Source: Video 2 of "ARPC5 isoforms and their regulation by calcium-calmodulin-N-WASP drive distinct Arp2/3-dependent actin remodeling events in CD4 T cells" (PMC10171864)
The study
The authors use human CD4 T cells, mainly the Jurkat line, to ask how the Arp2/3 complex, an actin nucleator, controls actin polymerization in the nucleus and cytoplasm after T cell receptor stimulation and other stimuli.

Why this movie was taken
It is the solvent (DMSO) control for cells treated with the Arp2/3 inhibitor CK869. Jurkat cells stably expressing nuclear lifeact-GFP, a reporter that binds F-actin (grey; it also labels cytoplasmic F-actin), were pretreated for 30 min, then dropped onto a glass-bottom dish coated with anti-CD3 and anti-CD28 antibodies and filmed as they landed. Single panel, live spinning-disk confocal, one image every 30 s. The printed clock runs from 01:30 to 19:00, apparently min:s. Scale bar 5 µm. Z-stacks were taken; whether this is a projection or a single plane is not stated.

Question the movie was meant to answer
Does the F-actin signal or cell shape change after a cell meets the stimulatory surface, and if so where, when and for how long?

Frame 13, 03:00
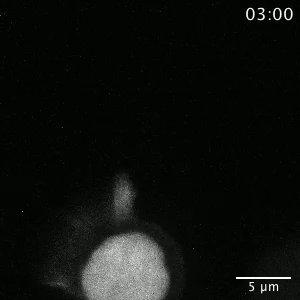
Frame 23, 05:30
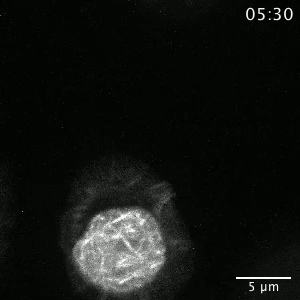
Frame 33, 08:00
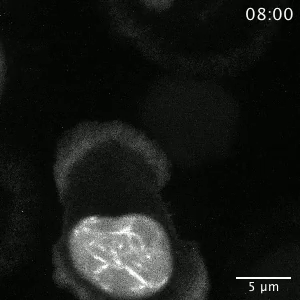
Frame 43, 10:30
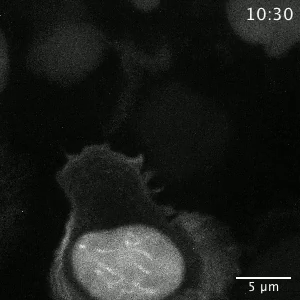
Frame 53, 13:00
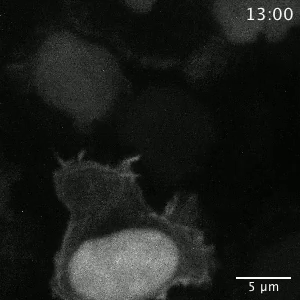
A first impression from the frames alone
One diagonal nuclear bundle grows in place while the mesh thins, and the last survivors lie roughly parallel to it. Seen: a short diagonal filament near the nuclear centre at 05:30 is followed at the same place and angle through 06:00 and 06:30, reaches several micrometres by 07:00, crosses another in an X at 07:30, and persists, thinner, to about 09:30. At 09:30-10:30 many remaining filaments share a similar orientation, unlike the mixed angles at 05:30. Inference: this looks like selective stabilization or merging into bundles rather than uniform decay, perhaps with formins, a crosslinker or chromatin channels guiding the survivors. A branched Arp2/3 mesh would not obviously give long straight elements by itself. The earlier notes give the coarsening; the continuity of one bundle and the emerging alignment go further.

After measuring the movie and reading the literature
Nuclear actin mesh thins to long aligned bundles
In one activated T cell (1 of 1 that could be measured), a fine actin mesh inside the nucleus gave way to a few long, roughly parallel strands before vanishing, but the movie cannot prove that the longest strand is one filament growing in place throughout.

This rests on one nucleus. Three tests the claim needs were unavailable or went against it: 3D tracking could not be run, alignment could not be tested in a second cell, and bundle identity across 06:00-06:30 found no support.

The Jurkat cell's nucleus is smooth on landing. About a minute and a half later it fills with a fine actin mesh, which opens into a few long strands and fades by about 11:30. The first reader proposed that one diagonal strand grows in place and that the last survivors run parallel to it.

The strand is real. Between hand-placed seeds it measures 3.3 µm at 05:30, 3.7 at 06:00, 4.7 at 06:30 and 7.5 at 07:00, then about 4-5 µm as its upper-left half breaks up. Brightness per length rises, unevenly and with clipped pixels near 07:00. Its angle is not constant: about 50° and 46°, then 30°, then back to 45°. Nuclear texture between 06:00 and 06:30 matched no better than a mirrored control (0.33 against 0.31), perhaps because the fit failed; 06:30 to 07:00 matched weakly. Each later step matched well (0.58-0.77 against 0.27-0.50), but longer gaps matched poorly. So the bundle can be followed step by step from about 07:00; descent from the 05:30 filament is unproven.

Order inside this nucleus rises from 0.2-0.3 in the mesh to about 0.6 at 09:00-10:30, at 20-37° below horizontal, in all 12 analysis settings. Smooth frames give 0.03-0.22, apart from 0.32 where a remnant lies. A simple squeeze should give about 0.16. Against this: about ten strands remain, tests without the largest strand are borderline (p 0.025-0.10 from 08:00 to 11:00), two of five mesh-versus-tail tests fail, the earliest filaments were also somewhat ordered, and the nucleus is cropped from 08:30.

Mechanism is untested. Uneven loss, with thicker elements outlasting thin ones, fits best, but turnover, projection and chance remain. Formins, crosslinkers and chromatin guidance cannot be judged here.

Both inhibitor movies lack the mesh. The other control shows persistent edge strands but is too coarse.

The source reports mesh and disassembly, and Fig 1F shows this cell up to the long-strand stage. No figure opened plots length or orientation; Fig 3 supplement 1 was not opened. Nuclear actin bundling is known elsewhere, and the closest paper could not be read. I rate this a new case of a known kind, in one cell.

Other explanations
Not exclusive.
1) Different bundles before and after 06:00-07:00. About 40% for that step. For: registration fails at f25-27 and the angle jumps 16°. Against: a bright segment lies near the same place at every time point, and the fit itself may have failed.
2) Nuclear deformation alone aligns filaments. About 15% as sole cause. For: bounding-box height/width falls 0.91 to 0.76 by f29. Against: an affine squeeze of an isotropic mesh should give S about 0.16 along the long axis (inference); observed about 0.6 at 20-37°, axis 4-18° (axis biased by cropping from f35). Shear was not modelled.
3) Projection or focus. About 20% as contributor. For: live settings were 10 planes 0.5 µm apart, focus held at the glass, so an X may be two bundles at different heights and flattening changes what is sampled. Against: it would not make texture match over successive steps.
4) Active bundling or elongation by formin, alpha-actinin or chromatin channels. 15%. No test in these movies. A review says alpha-actinin 4 is critical for nuclear filaments at mitotic exit.
5) DMSO-induced nuclear bundles (known, reference titles). Under 5%: the nucleus is smooth after pretreatment until after landing.
6) Lifeact stabilising filaments: cannot be excluded; the source says the mesh is seen without reporter.
7) Chance orientation of about 10 survivors in one cell. 25%: leave-largest-out p 0.025-0.10 for f33-f45, uncorrected.

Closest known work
Nearest opened: PMC10171864 (source; passages and figures read). Same cell; mesh, long bundle (Fig 1F) and disassembly are there. Left as new: stepwise tracking after 07:00, order rising to about 0.6, and the aligned tail, in one nucleus.
PMC10885181 (review, passages read): transient nuclear actin at mitotic exit needing alpha-actinin 4, and DMSO-induced nuclear bundles. Same: nuclear actin bundles. Differs: trigger and cell type; no alignment over time in the passages read.
PMC7645226 (Krippner 2020, nuclear actin bundling by alpha-actinin 4): tried, not in the open collection; probably the closest and unchecked, so novelty is limited.
PMC6872576 (opened, search terms found nothing; abstract): calcium-triggered transient nuclear actin through formin INF2; other nucleator.
PMC4577826 (abstract only): DNA damage gives long nucleoplasmic filaments via Formin-2 and Spire.
PMC10949937 (abstract only): fascin bundles resist cofilin; not nuclear.
PMC2538570 (title and abstract opening only): filopodia-like bundles from an Arp2/3 network with fascin in vitro, so straight bundles do not argue against Arp2/3 origin.
Tsopoulidis 2019: not found in the search; known only through the source.

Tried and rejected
First orientation script failed; its repair gave axis-swapped directions, so only a check and 29 directions are used. A first registration gave no output, replaced by a check. Rejected: repeated frames as evidence (pairs collapsed); bleaching as sole cause of ridge loss (mean falls about 12%, ridge coverage about 3-fold); stage jump (only 14:30-15:00); one constant angle. Not rejected: clipping. About 140 extra pixels reach 250 or more at f29, so brightness growth around 06:00-07:30 is a lower bound and the 08:00 peak is not secure. Merging was not measured.

